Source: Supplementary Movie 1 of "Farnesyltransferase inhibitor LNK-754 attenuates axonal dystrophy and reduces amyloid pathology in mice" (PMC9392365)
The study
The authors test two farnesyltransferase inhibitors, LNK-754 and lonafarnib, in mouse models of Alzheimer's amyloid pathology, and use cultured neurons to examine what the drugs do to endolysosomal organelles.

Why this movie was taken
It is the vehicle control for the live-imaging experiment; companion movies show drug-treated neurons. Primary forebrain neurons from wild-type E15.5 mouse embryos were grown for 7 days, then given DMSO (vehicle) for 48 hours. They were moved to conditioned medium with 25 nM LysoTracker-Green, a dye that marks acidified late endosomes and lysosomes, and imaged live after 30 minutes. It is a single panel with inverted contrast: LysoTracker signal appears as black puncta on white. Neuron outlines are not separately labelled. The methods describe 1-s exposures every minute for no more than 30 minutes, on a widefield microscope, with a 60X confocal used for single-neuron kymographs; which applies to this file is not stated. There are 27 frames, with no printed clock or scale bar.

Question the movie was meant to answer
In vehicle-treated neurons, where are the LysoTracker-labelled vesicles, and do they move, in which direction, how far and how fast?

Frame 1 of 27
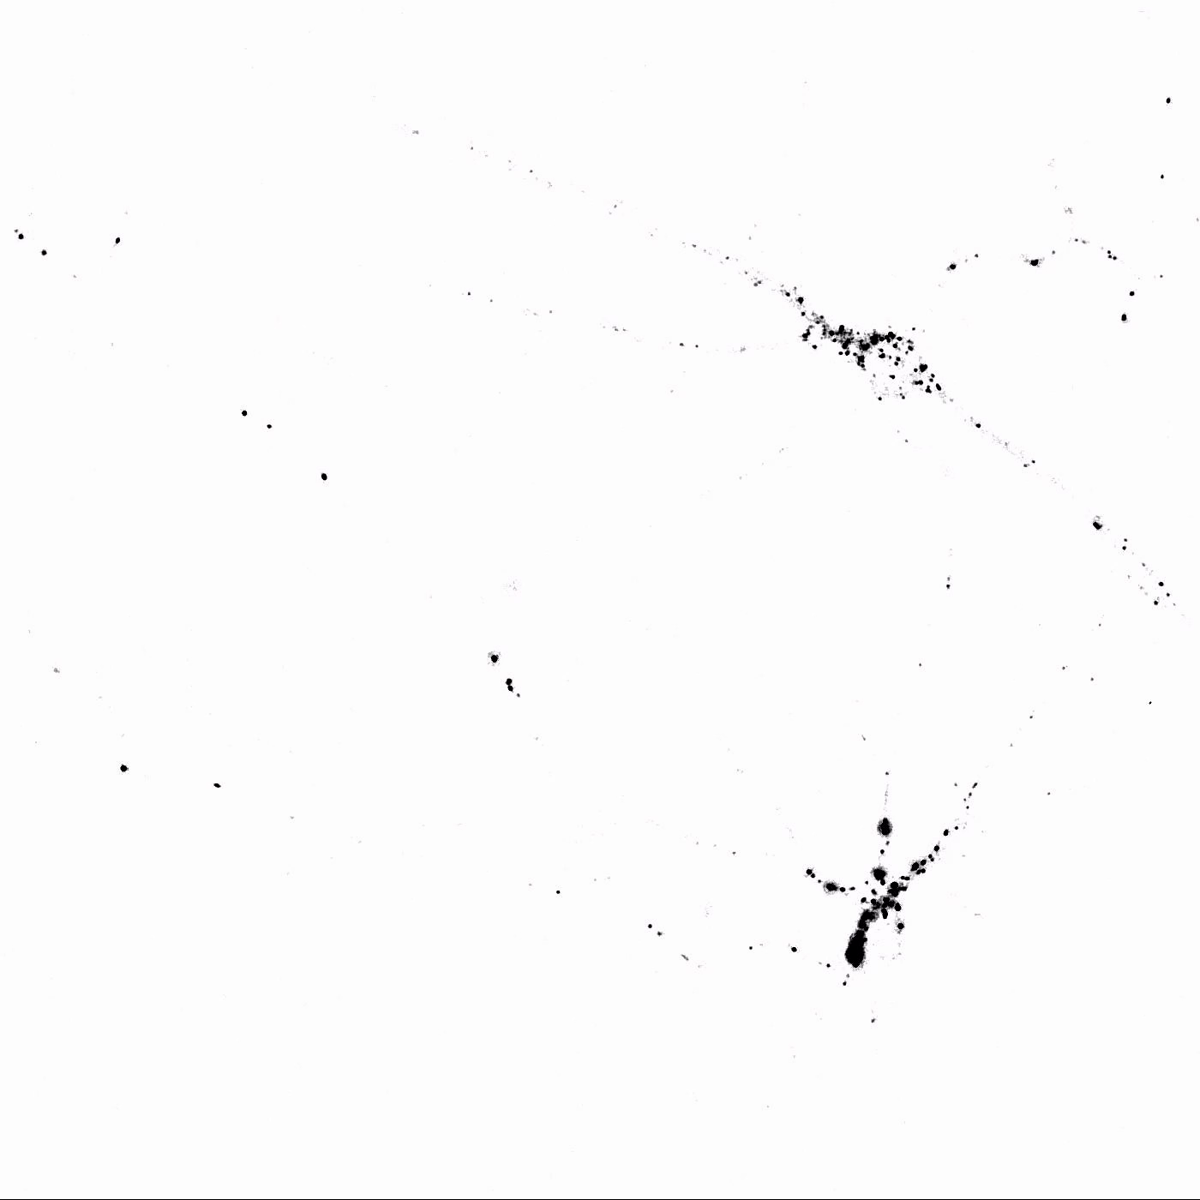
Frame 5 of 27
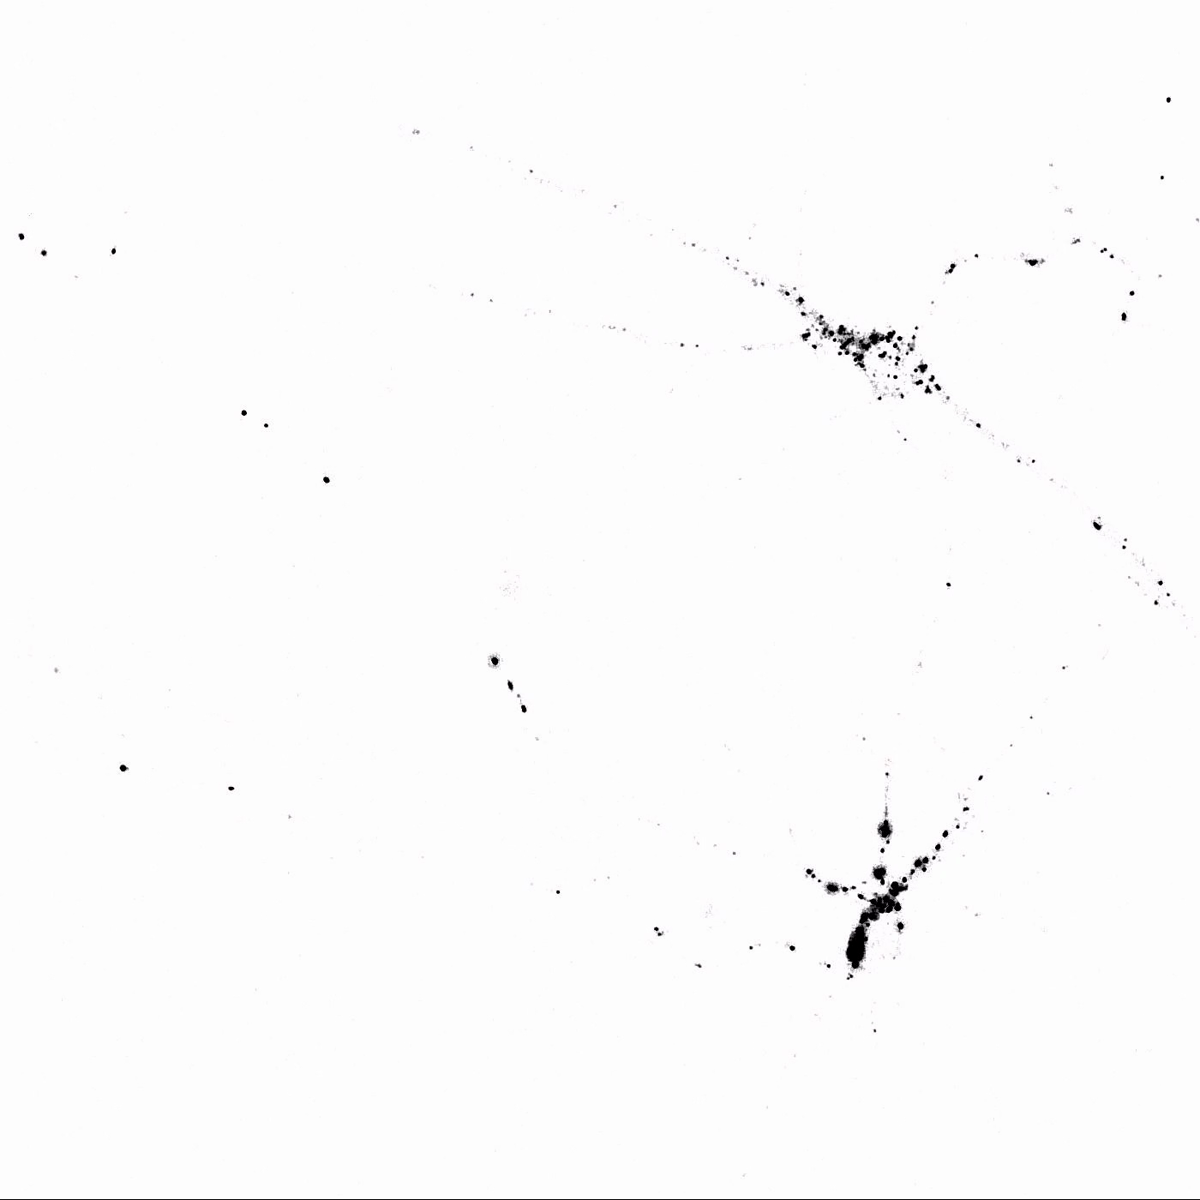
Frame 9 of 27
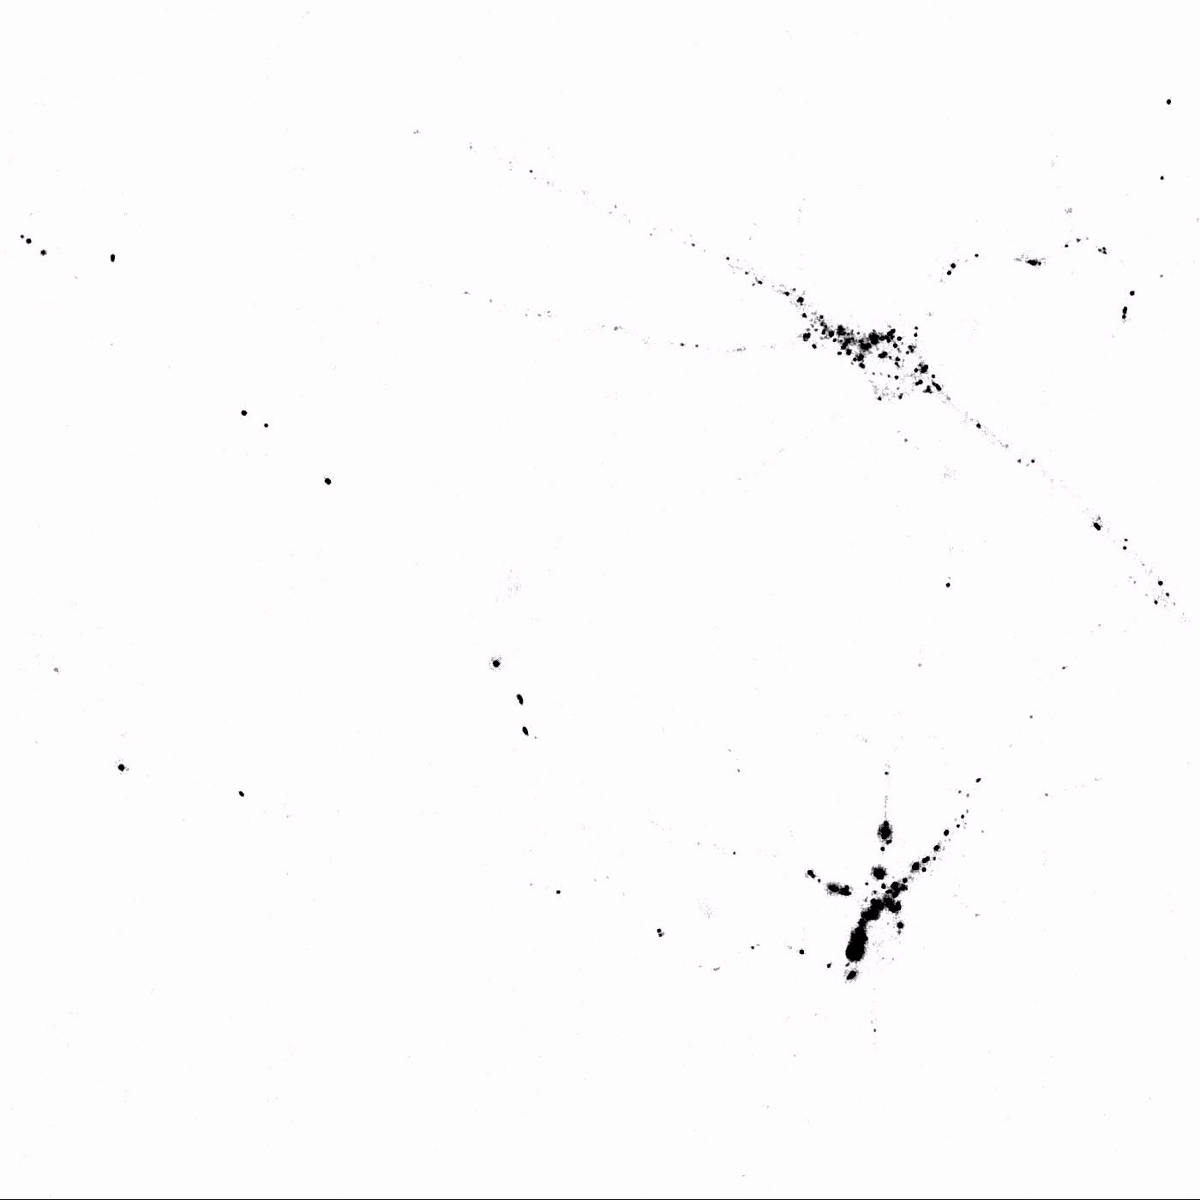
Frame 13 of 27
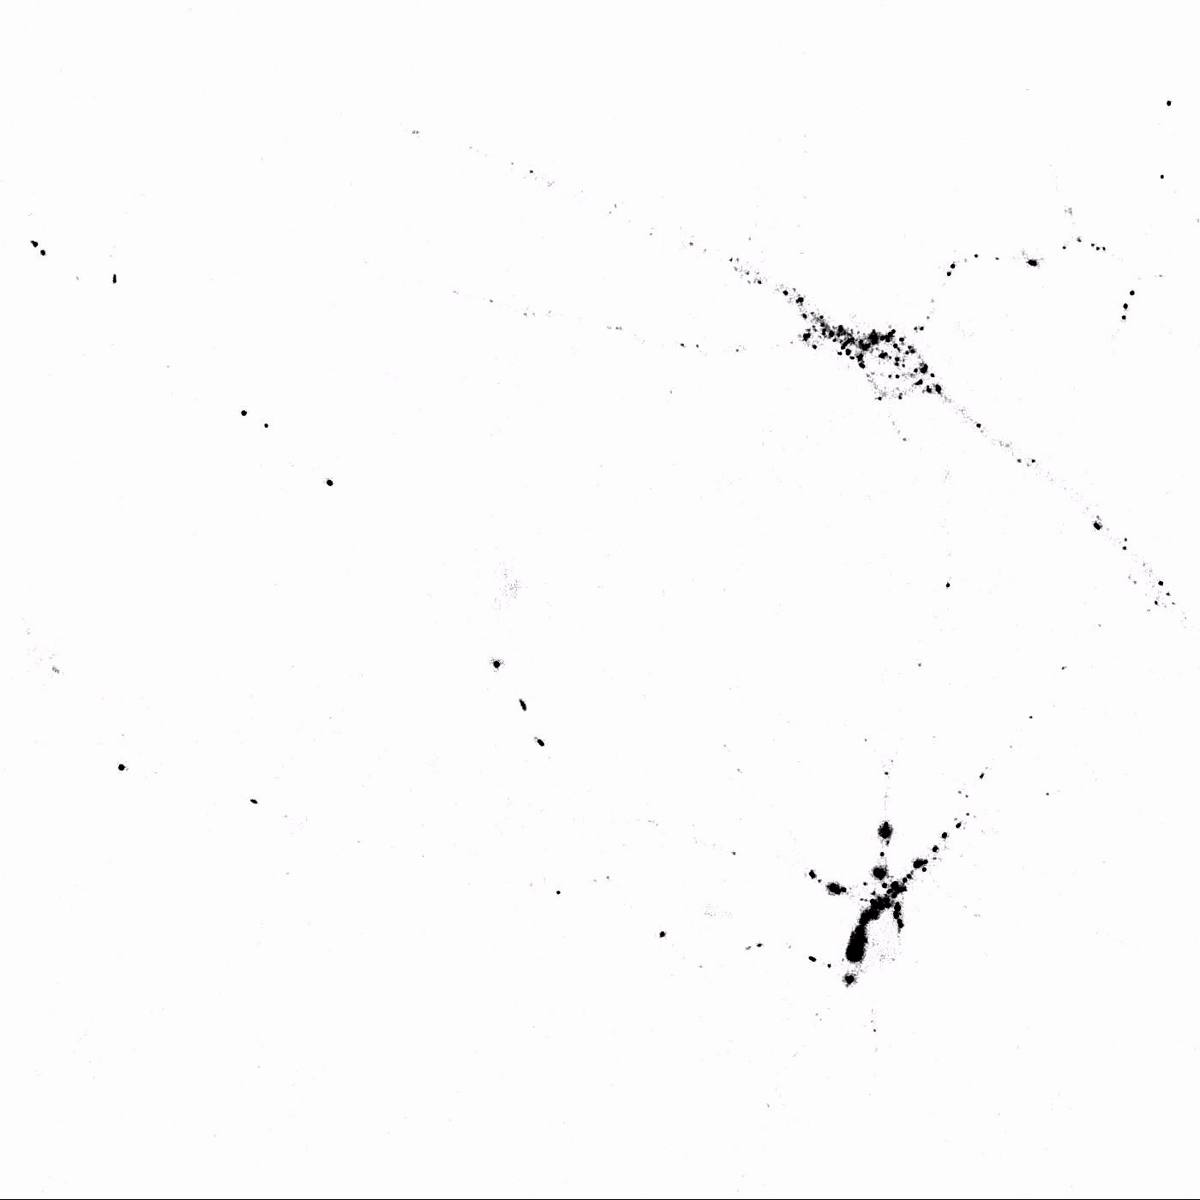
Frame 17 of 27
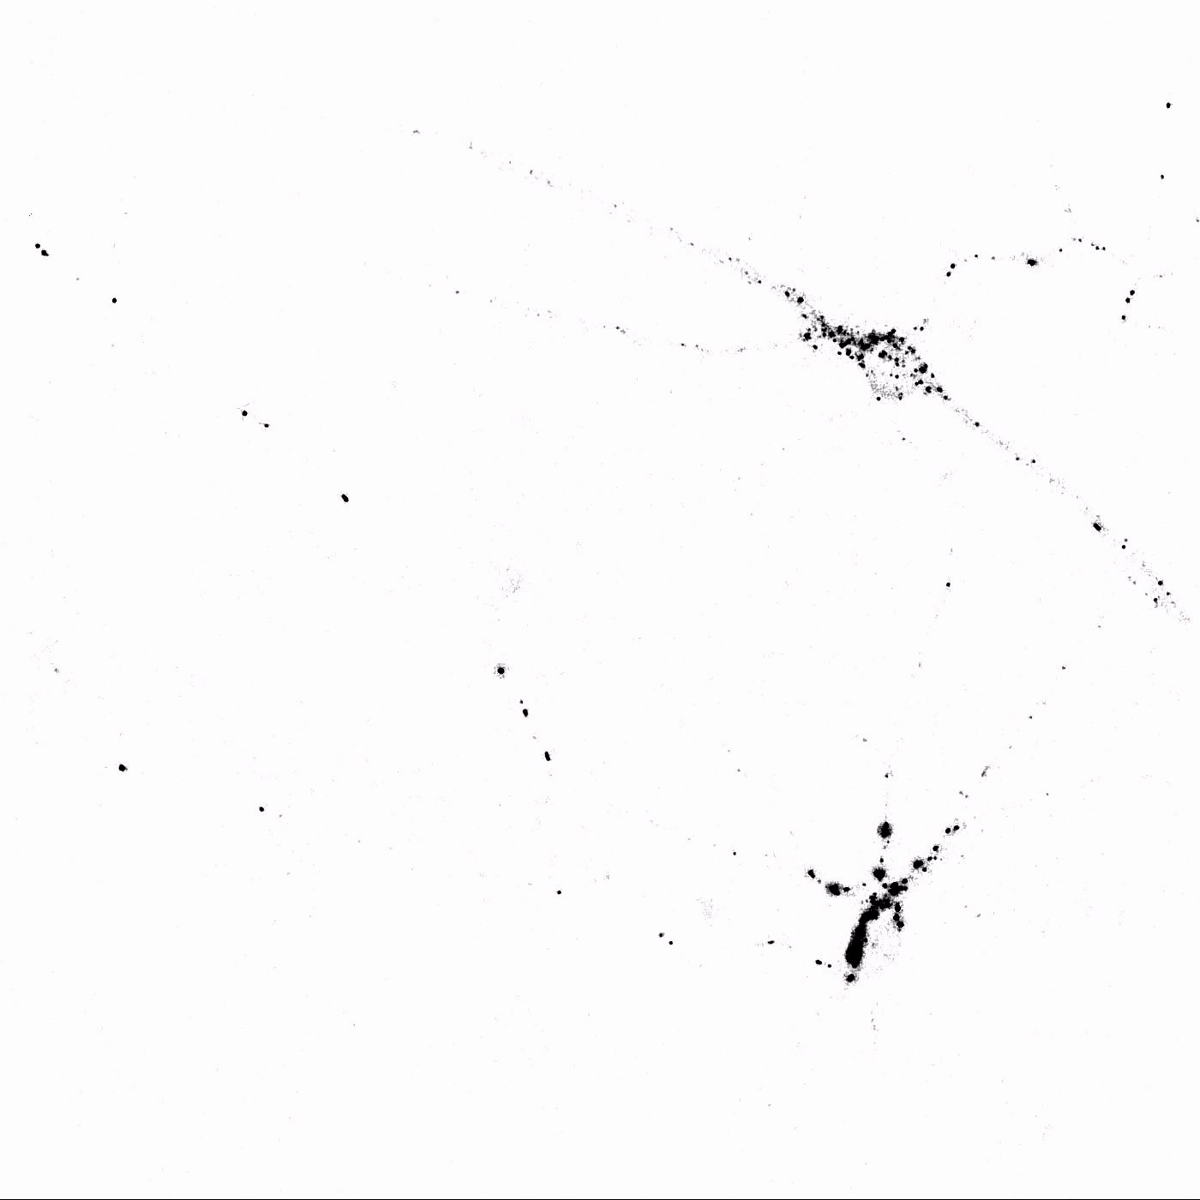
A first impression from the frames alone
Streaks in moving organelles question the assumed one-minute frame spacing. Seen: several travelling organelles look drawn out along their heading in the frames when they step. At frame 21 a lone organelle is a streak, then becomes compact at the streak's leading end. Another is drawn out in successive steps at frames 26-27. The track vesicle is a streak at frame 19. Streak length looks comparable to the frame-to-frame step. Known: a 1-s exposure taken once a minute would record only a small part of a steady minute-long run. Inference: if the streaks are motion blur, exposure fills much of the interval and frames are probably seconds apart. These would then be ordinary motor runs sampled almost continuously. If spacing really is one minute, the persistent small steps mean very slow creep, and the streaks are real stretching or bursts caught by chance. Either answer changes how the control baseline is read.

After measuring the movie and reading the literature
Streaked lysosomes point to seconds-long frame gaps
In this movie fast-moving lysosomes are smeared along their path by much of the distance they travel between frames (43 of 44 fast observations), so the frames were very probably taken seconds apart rather than once a minute as the Methods wording suggests.

Three tests that would settle this could not be run: there is no timing metadata, no movie with a known interval, and display saturation left no track for a dimming test. What follows rests on shape, motion, simulation and the paper's figure.

Motors haul lysosomes along neurites in runs broken by pauses. Whether this control movie shows such runs or very slow creep depends on the frame interval, which the file does not print.

The streaks are real. The lone organelle measures 12.3 by 4.6 px at frame 21 and is round at frame 22. The second organelle is drawn out at frames 25-27. One cited case, on the track near the lower cell, looks like two puncta meeting. Among isolated objects, 43 of 44 fast observations (9 tracks) are streaked along their heading, against 15% of near-stationary ones. Elongation follows the current step and not steps two or more frames away, and successive streaks overlap end to end. The drug movies repeat it: 74 of 74 and 146 of 153.

The cause is inferred. Simulated exposures filling 1/60 of the interval give no streaks; the measured slopes of 0.61-0.71 need about three quarters or more. With the stated 1-s exposure, that means about 1.0-1.3 s per frame.

The figure also points to seconds. Plotted distance over speed is about 50 s in 6 of 6 groups, about 1.9 s per frame if tracks span the movie. With the scale bar on the panel of this field, steps over exp. 1 speeds give 2.0-2.2 s in 3 of 3 movies; exp. 2 speeds would give nearer 3 s. At one minute, the largest step would be 0.06 um/s, below the authors' kymograph threshold.

Against a tidy answer, blur and figure disagree by up to about threefold, and irregular motion does not explain it. The slope also drops at a high threshold (0.49 in the control), and many stationary puncta are not round. Longer exposure, averaging at export or scale error may contribute; some real stretching is not excluded. None of these rescues one-minute spacing.

"1-s exposures were taken every minute" may mean one minute of imaging per area; that is a guess. At about 2 s, fast control steps have a median near 0.6 um/s, ordinary motor transport. The streaks are an imaging artefact that serves as a rough clock, with no new biology.

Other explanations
1) True one-minute spacing, 1-s exposures, bursts caught by chance: simulated 1/60 exposure streaks 0% of fast observations against 43 of 44 seen; clashes with plotted speeds. About 2%.
2) One-minute multipoint round-robin: fits the arithmetic (20-30 areas, 27 frames, 30 min), but needs streaks absent, and position is stable to under a pixel. About 2%.
3) Real stretching of organelles as the main cause: lone organelle is compact one frame after a streak and elongation is locked to the current step, but stretching under motor load could also track speed. The overlapping ends and figure timing favour blur. Dimming, the best discriminator, was untestable. About 2% as main cause; a minor contribution is not excluded.
4) Touching puncta: explains the cited track vesicle and some outliers; not isolated movers.
5) Frame averaging or blending at export: would also mean integration over much of the interval; the two-lobed streak at frame 25 fits a pause or blending. Not excluded, and could explain the 1-versus-2-s mismatch. It would not by itself make one-minute spacing agree with the plotted speeds.

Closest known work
Nearest: PMC9392365 (source, opened): same data; its plotted distances and speeds already imply about 50-s tracks; does not mention streaks in the passages read. Left as new: only the streak measurement and the note that the Methods wording does not fit the movies.
PMC5418599 (opened): motion blur distorts spots when movement during exposure rivals spot width; same optical principle, for diffusing single molecules, not used to recover an interval.
PMC10576257 (opened): neuronal lysosome transport imaged every 0.75-1 s for 90-120 s; similar sampling to that inferred here, no streak test in passages read.
PMC10813644 (opened): LysoTracker in axons at 3.3 frames/s, 115 ms exposure; no streak test in passages read.
Six searches found no comment on this movie's timing; this is not proof of absence.

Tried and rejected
First simulation used too broad a spot (sigma 2) and underpredicted slopes even for continuous exposure; repeated with widths bracketing the stationary puncta and with run-and-pause motion. My idea that irregular motion explains the mismatch between blur and figure timing failed. First measurement picked stray specks in a few patches; corrected in a check with a similar slope. Dimming test found no usable tracks. The frame-19 streak beside the lower cell is probably two puncta.

